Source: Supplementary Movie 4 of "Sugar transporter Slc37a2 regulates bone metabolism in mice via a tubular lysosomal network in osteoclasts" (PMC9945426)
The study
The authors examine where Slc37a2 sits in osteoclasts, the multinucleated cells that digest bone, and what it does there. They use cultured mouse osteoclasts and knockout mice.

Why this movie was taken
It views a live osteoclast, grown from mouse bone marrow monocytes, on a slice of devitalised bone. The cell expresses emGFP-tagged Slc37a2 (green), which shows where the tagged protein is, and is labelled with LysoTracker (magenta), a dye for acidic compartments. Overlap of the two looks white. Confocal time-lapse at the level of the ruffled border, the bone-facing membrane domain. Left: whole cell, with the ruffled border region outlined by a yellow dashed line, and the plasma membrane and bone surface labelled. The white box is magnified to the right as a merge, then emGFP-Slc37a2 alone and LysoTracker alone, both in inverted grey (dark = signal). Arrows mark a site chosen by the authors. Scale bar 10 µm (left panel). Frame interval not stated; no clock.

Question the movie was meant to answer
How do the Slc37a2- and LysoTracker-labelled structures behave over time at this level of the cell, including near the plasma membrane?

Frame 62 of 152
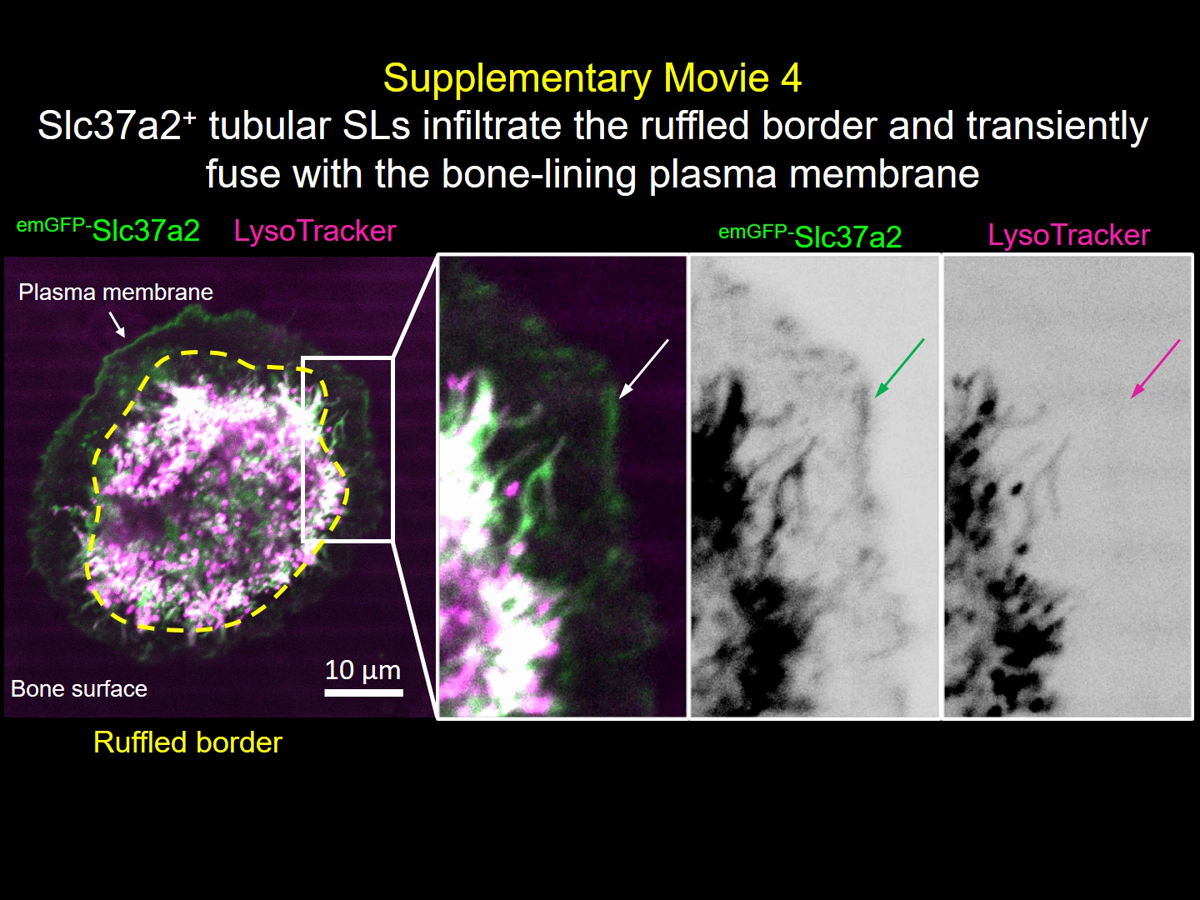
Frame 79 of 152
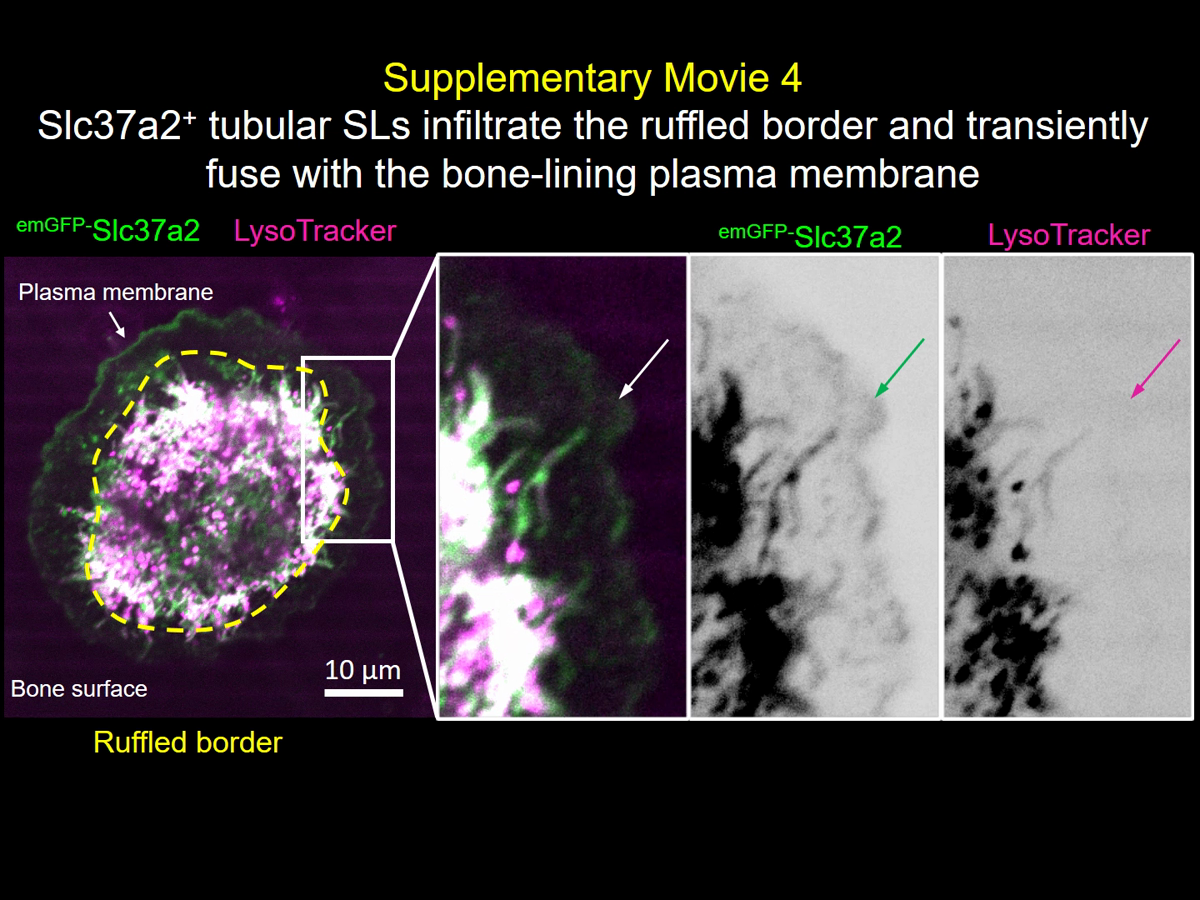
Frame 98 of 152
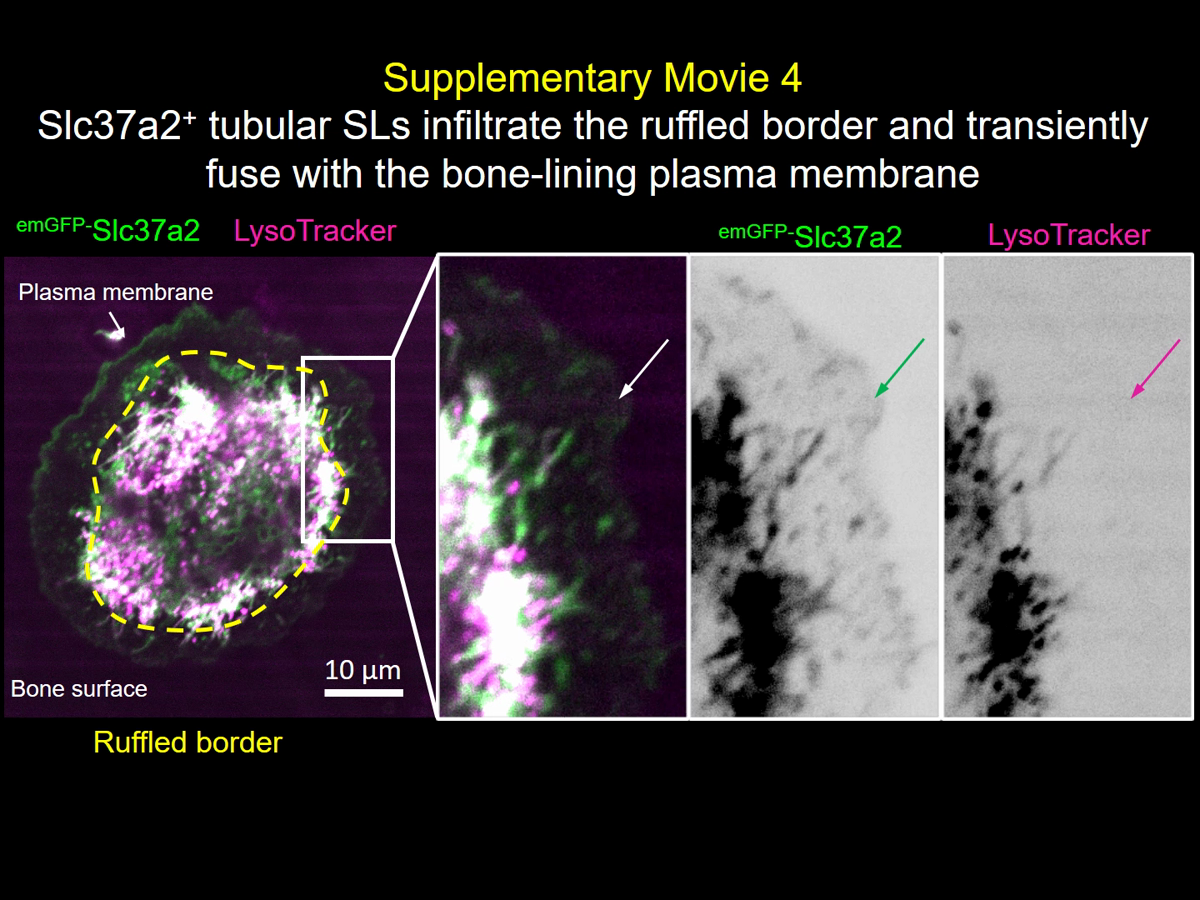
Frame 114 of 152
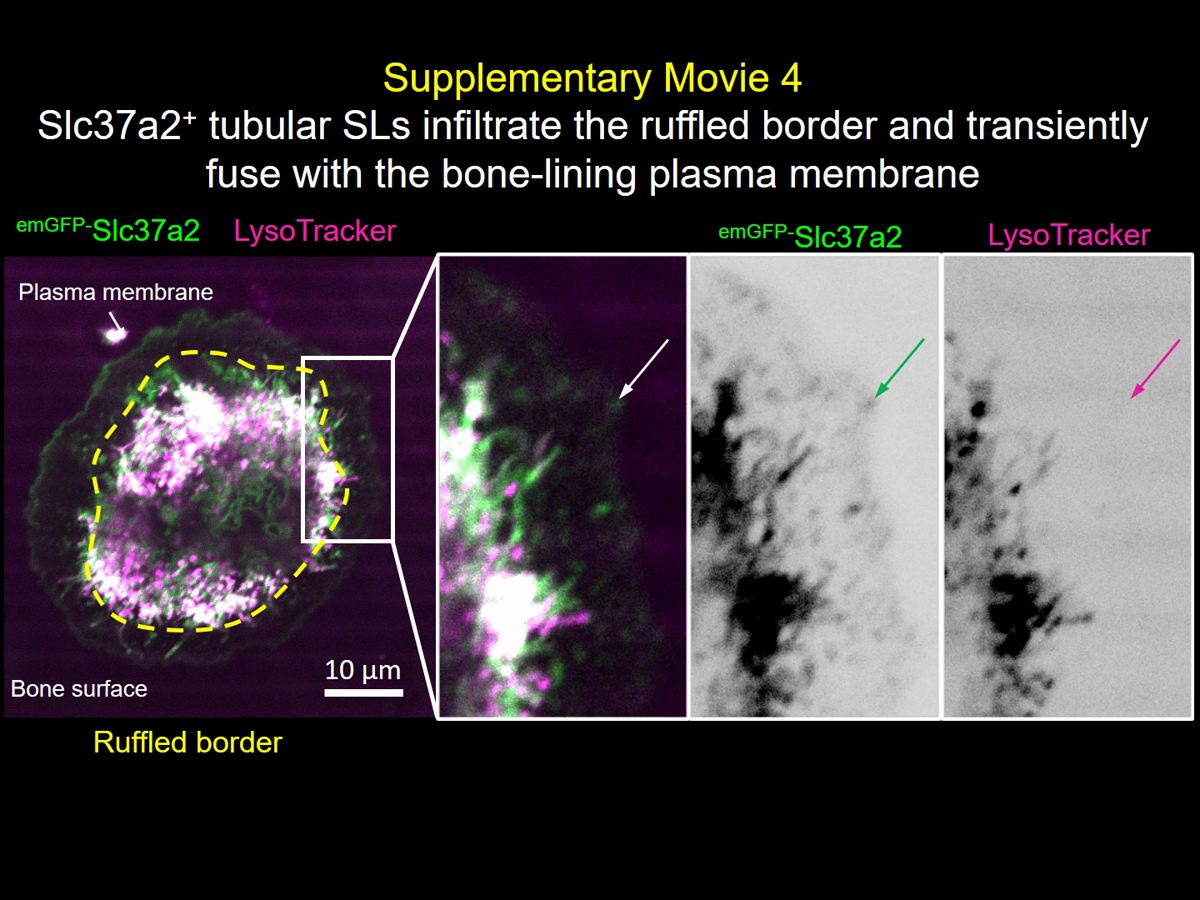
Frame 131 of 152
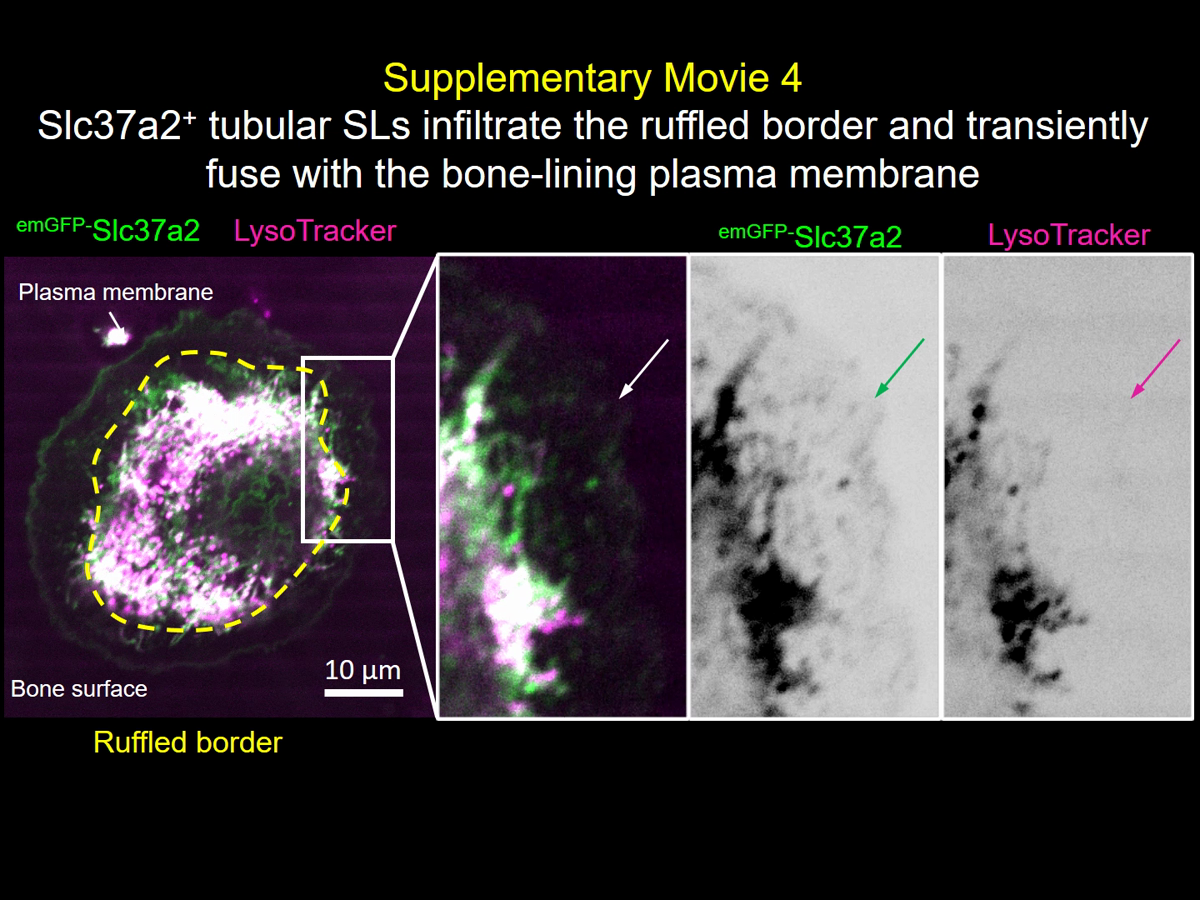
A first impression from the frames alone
The ruffled-border centre empties, leaving a crescent of acidic organelles around Slc37a2-positive loops. Seen: the packed, speckled centre becomes dye-poor, exposing faint looping Slc37a2 membranes, while the masses on either side join into a crescent by frame 131. Inference: acidic organelles may redistribute toward the margin, discharge, or move out of plane as the cell or bone surface shifts. The loops could be drained ruffled membrane, ER or empty tubules. Centre-to-margin reorganisation could mark a change of resorption phase.

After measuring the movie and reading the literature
Acidic organelles clear, revealing faint dye-poor membrane loops
In one bone-digesting cell, acidic organelles disappear within about two minutes from the middle of the viewed plane, leaving a crescent around faint membrane loops that carry the transporter but almost no acid dye; why they disappear is not known.

Untested first: no volume was recorded over time in the files I have, and there is no plasma-membrane, ER or bone marker in this cell. The cause of the clearing and the identity of the loops are therefore inferred, from 1 cell and 1 event.

An osteoclast digests bone through its ruffled border, fed by acidic secretory lysosomes. What is seen is that the middle of this region starts packed with acidic, Slc37a2-bearing organelles and ends nearly free of them. Corrected dye falls from 141.6 to about 41, the steepest part (85 to about 41) between frames 95 and 123, within about two minutes. Dye spots fall from 52-70 to 23. Surrounding masses brighten meanwhile and form a crescent, which excludes bleaching as the late cause. The earlier decline is partly shared by the top mass. Frame 131 belongs to the last new image before the file restarts.

Green rings, then long branching lines, appear at the edge of a green sheet. Their dye-to-green ratio is 0.06-0.14, against about 0.6 on the authors' tubule in the same cell; their green contrast equals the rim's. Similar dye-free folds lie in the lamella of the one Movie 3 osteoclast. I read the loops as surface-membrane folds, at only about 0.55. Against this, the tag is isoform 2, whereas extra plasma-membrane preference is described for isoform 1, and the loops keep weak dye correlation and a lower ratio than the rim.

Axial change is the favoured cause of the clearing. Fig. 4c, evidently this cell late, has an organelle-free region in XZ reaching close to the imaging plane, and debris comes into view from about frame 84. The left and bottom rim is stable, but the upper-right rim fades and moves inward, so tilt, focus drift or local shape change cannot be told apart. Lateral motion, about 1 µm per minute, is too small alone. Green and dye fall together, so organelles leave rather than merely losing acidity. Discharge is not excluded: my burst test failed on the authors' own fusion event.

Movie 5b, one untransfected cell, has dye-poor patches that move and refill; it has no Slc37a2 channel.

The paper shows the dye-poor centre in Fig. 4c and ring-averaged dye in Supplementary Fig. 4c; I found no discussion of clearing or loops. Fusion and uptake zones are known, as are central collagen clearance and slow actin crescents. What remains new is a single time course, a modest case of a known kind.

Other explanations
1. Lateral redistribution to the margin, about 0.2 as main cause. For: margins brighten as the centre empties; block matching gives about 0.8 px per image up and right in the centre at frames 106-131, about 1 µm/min. Against: about 1.3 µm over those images, for a clearing over 15 µm wide (estimated from the scale bar). Mass balance impossible because of saturation.
2. Discharge into the resorption space, about 0.1. Green and dye halve within about one image, so organelles leave rather than only losing acidity. My burst test had no power: at the authors' own fusion site, moving tubules hid any release. Absence of a burst is therefore not evidence.
3. Stage, focus or tilt drift, about 0.25. For: debris entering, upper-right rim fading and moving. Against: stable left/bottom rim, which excludes only a uniform defocus.
4. Bleaching or dye leakage. Rejected for frames 95-131 (margins brighten); may contribute earlier.
5. Loops are ER or nuclear envelope, about 0.1. Endogenous Slc37a2 correlates little with PDI in Fig. 3b, but the overexpressed tag was not tested in this cell.
6. Loops are drained or neutral tubules or vacuoles, about 0.25. Rings at frames 79-90 fit; long branched sheet edges fit less well. Some residual dye correlation fits too.
Causes and identities are separate questions.

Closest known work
Nearest: PMC9945426 (source, opened): same cell in Fig. 4c with dye-poor green centre, and ring-averaged dye fluctuation. Left as new: the time course of one central clearing, the crescent, and the loops' low dye with rim-like green.
PMC5482982 (opened by passages): live osteoclasts on bone; collagen cleared outward from the centre, actin ring becoming a crescent over hours. Same: centre differs from edge. Differs: actin and collagen, images every several minutes, no lysosome imaging in the passages read; our crescent is of organelles and forms in minutes.
PMC7589333 (opened by passages; review): fusion and uptake zones in the ruffled membrane. Differs: static scheme, no live switch.
Not opened, abstracts only: PMC10135754 (altered lysosome distribution without LRRK1), PMC5928161 (a3/Rab7 lysosome trafficking), PMC8042231 (pit-to-trench review).

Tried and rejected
Phase-correlation drift test gave exactly zero because of fixed labels; discarded. First debris box held the label arrow; redone in a check. A check gave no output; replaced by checks. The burst test failed its positive control and is not used; the earlier statement that no dye burst is visible is withdrawn. The earlier statement that the rim is stable is narrowed to its left and bottom part after the upper-right rim was measured. Late bleaching rejected. In-plane mass balance abandoned because of saturation.

